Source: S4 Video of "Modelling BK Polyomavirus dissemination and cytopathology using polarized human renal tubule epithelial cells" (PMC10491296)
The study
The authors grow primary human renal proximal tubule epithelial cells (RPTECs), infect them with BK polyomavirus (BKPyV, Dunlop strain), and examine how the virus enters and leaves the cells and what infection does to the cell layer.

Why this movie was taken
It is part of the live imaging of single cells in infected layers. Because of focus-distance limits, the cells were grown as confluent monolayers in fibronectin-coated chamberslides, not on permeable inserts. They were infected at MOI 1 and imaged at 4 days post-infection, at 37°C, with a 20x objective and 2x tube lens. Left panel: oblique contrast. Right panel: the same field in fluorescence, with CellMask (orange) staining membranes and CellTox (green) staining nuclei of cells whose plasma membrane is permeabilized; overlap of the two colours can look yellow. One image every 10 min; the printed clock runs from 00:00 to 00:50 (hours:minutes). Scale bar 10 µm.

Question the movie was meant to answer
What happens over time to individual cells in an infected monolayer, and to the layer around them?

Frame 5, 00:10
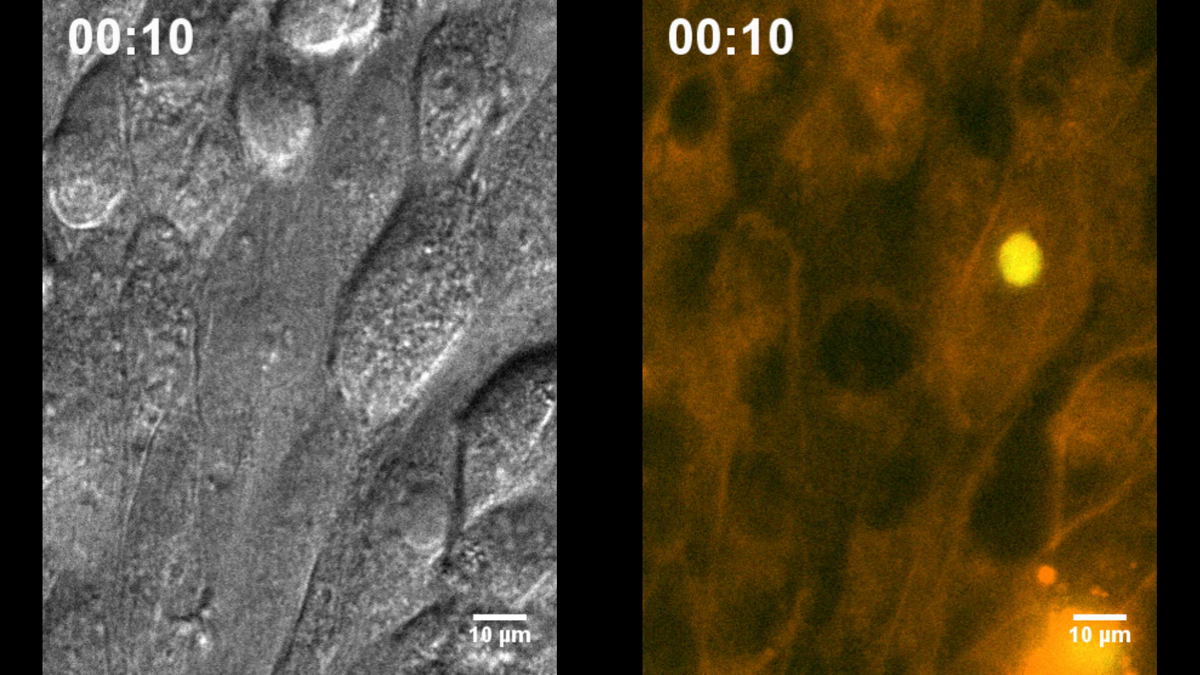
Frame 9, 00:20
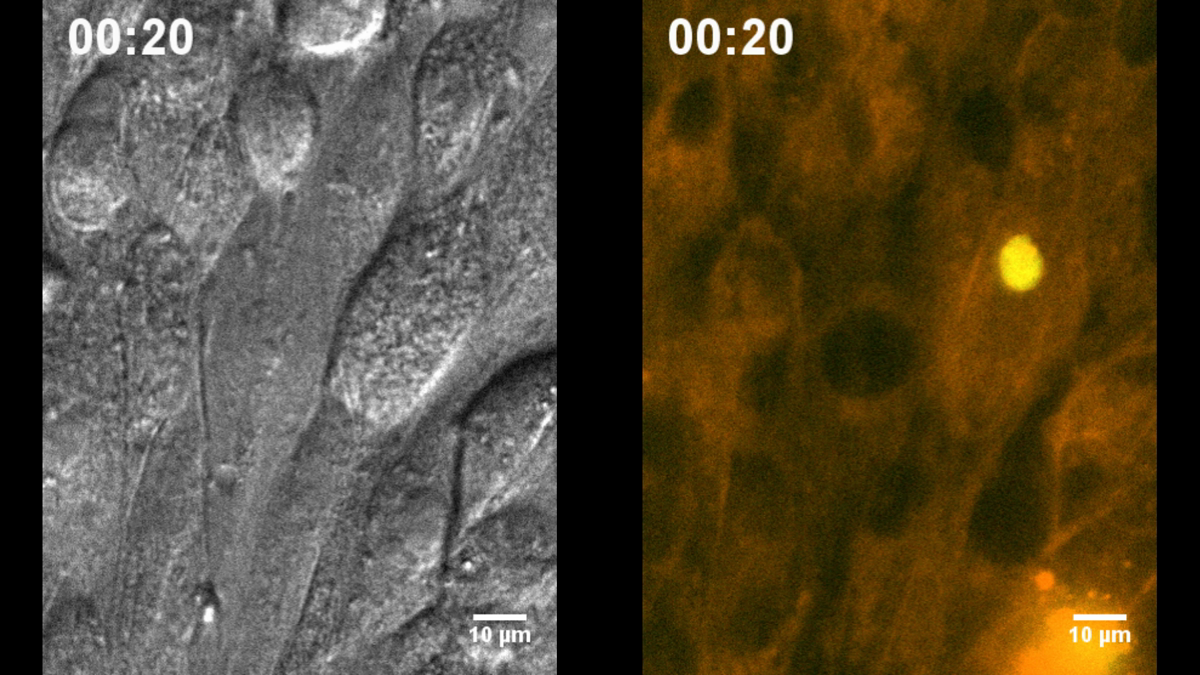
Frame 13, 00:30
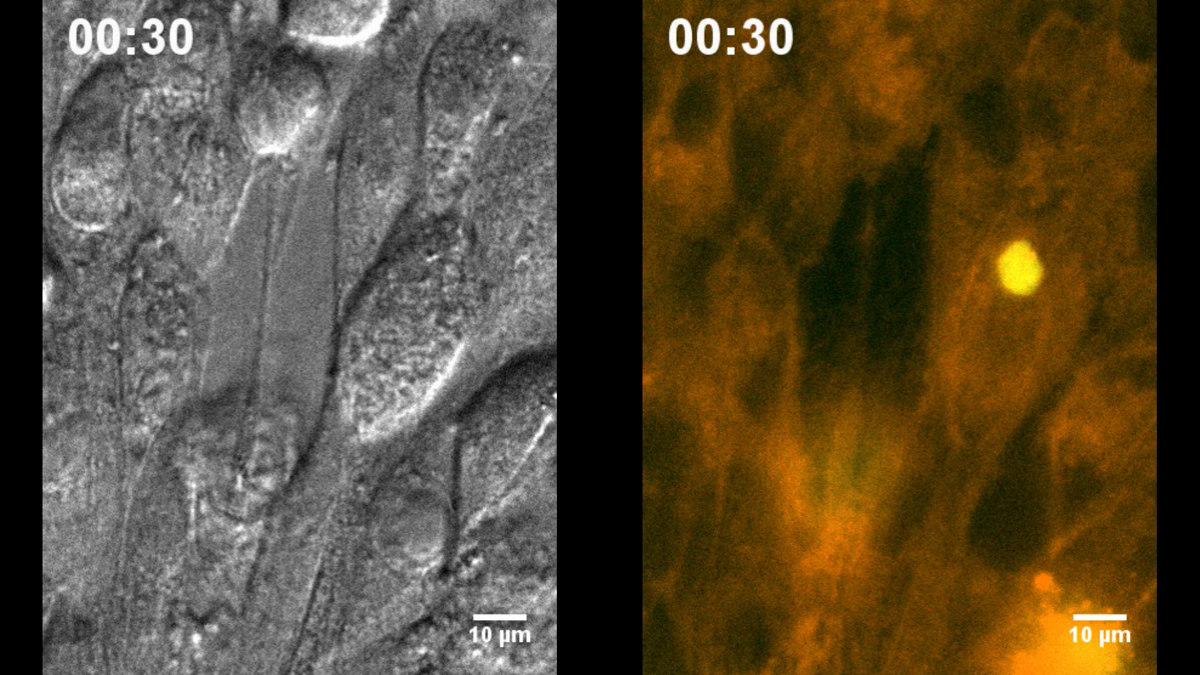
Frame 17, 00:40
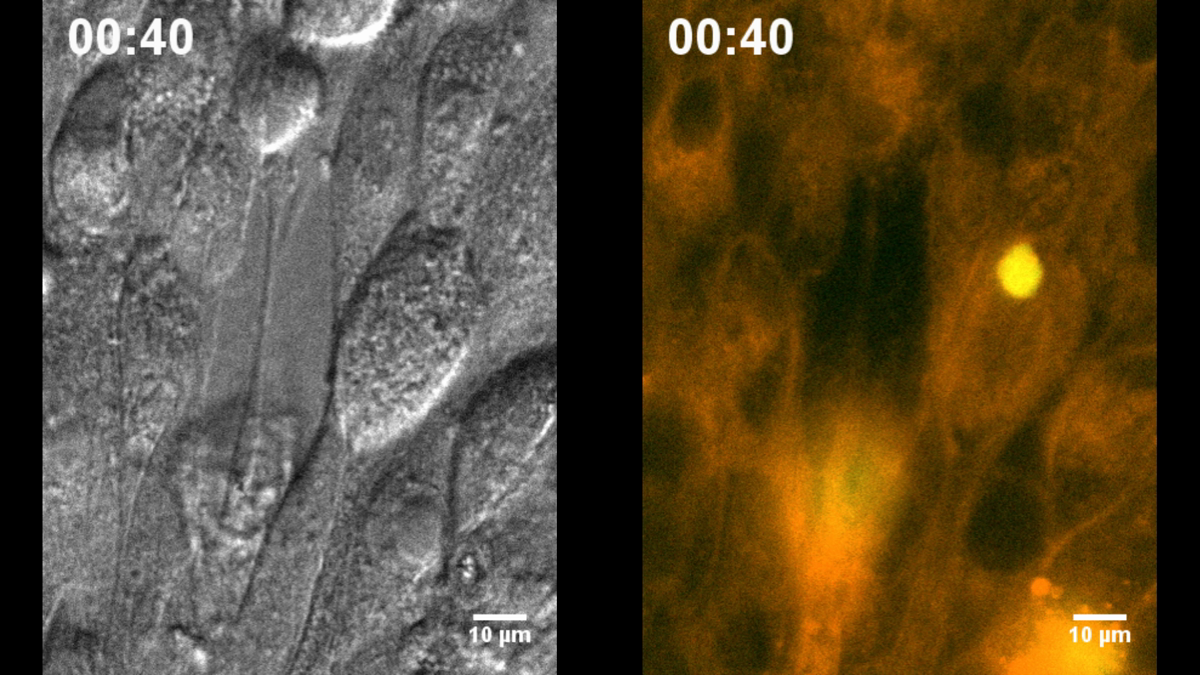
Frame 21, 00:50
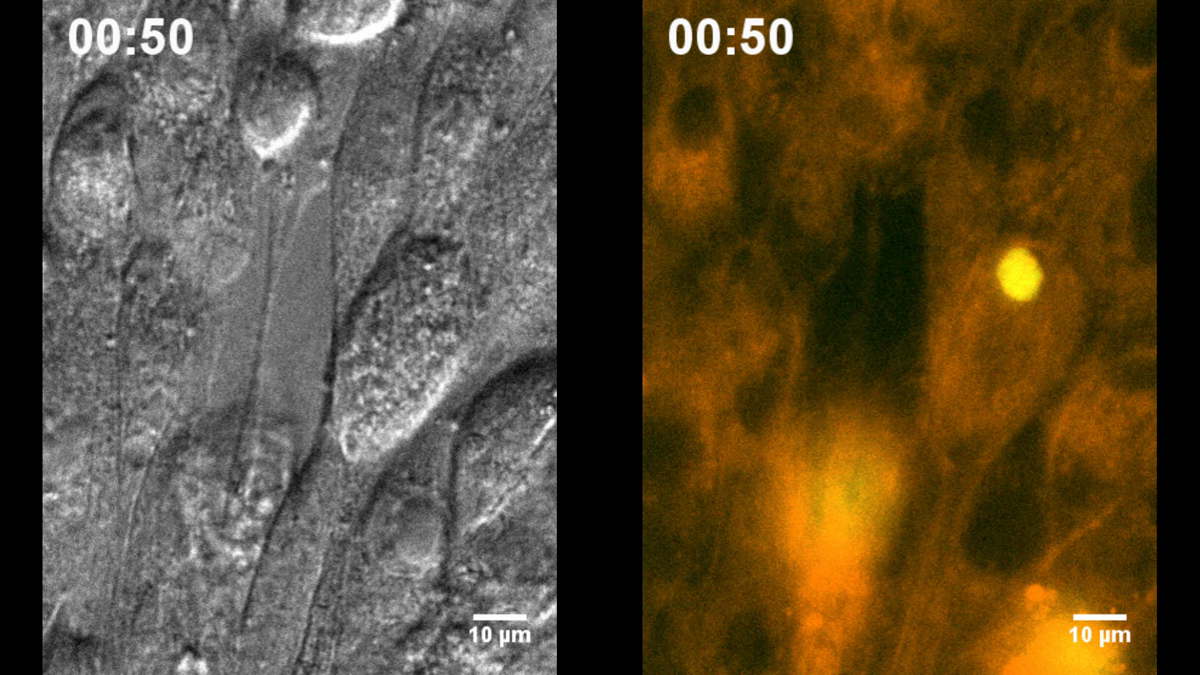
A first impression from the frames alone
An attached cell fails by one-sided, in-plane recoil that drags its intact nucleus, rather than by visible squeezing-out. Seen: the cell is flat and dye-excluding at 00:20. At 00:30 its body is heaped at its lower end, its round nucleus lies about 24 µm away at about the same diameter, and a gap about 45 µm long is bare. Established: epithelial extrusion usually involves neighbours contracting around and under the dying cell, so the layer stays closed. Inference: adhesions at the upper end probably failed first while the lower end held, so stored tension pulled the cell into a heap. This would be a shedding mode that opens the layer. Growth on stiff fibronectin-coated plastic or glass, rather than infection, could favour it.

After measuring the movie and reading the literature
Dying cell collapses to one end, leaving hole
In a virus-infected kidney cell layer, one flat cell (1 of 1 such event on film) collapsed toward one end within ten minutes as its membrane became leaky, leaving an open strip; the authors already report this as sloughing off.

What cannot be tested comes first. There is no image between 00:20 and 00:30, no z-stack of this event, no adhesion or tension label, no mock chamberslide movie and no infection stain of this cell. The mechanism, and any link to infection or substrate, stay open. Everything below rests on one cell.

What is seen is clear. The file has six distinct images. Until 00:20 a broad flat cell holds a dye-free nucleus about 18 µm across. At 00:30 a strip about 45 µm long is bare, darker than any nucleus in the field, and the body is heaped below it. The CellTox patch lies 22 µm, later 26 µm, from the old nuclear centre. The rest of the field does not jump, so drift is excluded.

Several parts of the first reading weaken. CellTox has already entered at 00:30 and more than doubles by 00:40, so rupture and collapse share one interval and their order is unknown. An intact nucleus of unchanged size cannot be measured. 'In-plane' is doubtful: the patch's edge is 2.6-3.4 µm wide against 2.0 µm for a retained nucleus, and underlying edges show through the heap. That suggests lifting without measuring it. The anchor at the lower end is unseen, because the bright tail runs out of the field.

The contrast with extrusion holds in small numbers. In S3, 0 of 2 permeabilising cells collapsed to one end or opened a new bare area. In S4 the hole shrinks only 13% in 20 minutes. Against a purely cell-autonomous event, two borders moved inward by 0.5-0.6 µm before collapse, at low to moderate image correlation. A fast push by neighbours is unlikely but not excluded.

The best account is that the upper end let go and the dying cell drew together toward its lower end. Stored tension, active contraction and collapse after lysis cannot be separated.

The source paper already reports the event: cells 'sloughed off the surface, leaving a hole', citing this movie and Fig 8B, which prints the same cell at the same times. Methods define sloughing by the gap, and about 30% of detached cells sloughed, from 71 examined. Related mechanics are in print in PMC10165398 and PMC7810754. What remains is a measured direction and displacement in one published cell: a small refinement, so the score is low.

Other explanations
1. Ordinary extrusion by neighbours. For: inward border shifts of 0.5-0.6 µm before collapse; a push inside 10 min would be missed; thin basal protrusions would be invisible. Against: bare strip remains, shrinking only 13% in 20 min; both S3 cells leave no new bare area, the darkest 0.1% staying at 10-12, whereas in S4 it falls 26 to 9. About 0.07.
2. Lysis first, then collapse. For: CellTox already in at 00:30. Against: weak and more than doubling by 00:40, so entry is probably recent. Order unresolved; about 0.35, and compatible with sloughing.
3. Pulling by a neighbour. For: lower-left patch moves 0.8 µm in the collapse interval; the right-hand cell moves 0.7-1.0 µm per step downward. Against: far below 22 µm. About 0.05.
4. Flow or stage jolt. Against: the field and retained nucleus do not jump; upper-left and right borders shift no more than 0.12 µm across the collapse. Below 0.03.
5. Infection-specific shedding: untested.

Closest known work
Nearest: PMC10491296 (source, opened). Same event, same frames, named and counted as sloughing that leaves a hole. Left as new: only the measured one-sided displacement (22-26 µm) and its coincidence with CellTox entry, in 1 cell.
PMC10165398 (opened): partial adhesion loss in HeLa cells triggers actomyosin-driven rounding, retraction fibres and further detachment. Same: collapse with strands left behind. Differs: enzymatic, living cells, no infection.
PMC7810754 (opened): on a 30 µm non-adhesive patch a dying cell detached without simultaneous sealing by neighbours. Differs: engineered substrate, apoptosis.
PMC11581322 (opened): BKPyV in RPTECs with CellTox time-lapse; lytic death, no sloughing in the passages found.
PMC11852777 (not opened, abstract): measles infectious centres detach en masse, viable.

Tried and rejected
Drift or jolt: rejected. 'Frames 9-16' contain just two time points. First CellTox script failed on a frame without signal, rerun. The relative-threshold gap detector gives 66-221 µm² in S3 and rises there over time, from dark areas present at the start, so it is not a clean negative; the darkest-0.1% level was used instead and does detect the S4 gap. My earlier use of the smeared orange edge of the heap as proof of defocus was dropped, since it compared different structures; the same-channel CellTox edge test shows only modest blur. My earlier 'no convergence' was narrowed after border strips showed 0.5-0.6 µm inward shifts with low to moderate correlation. Nuclear diameter after collapse: not measurable. Correlation of the lower-left border across the collapse is 0.05, so that shift is unusable.

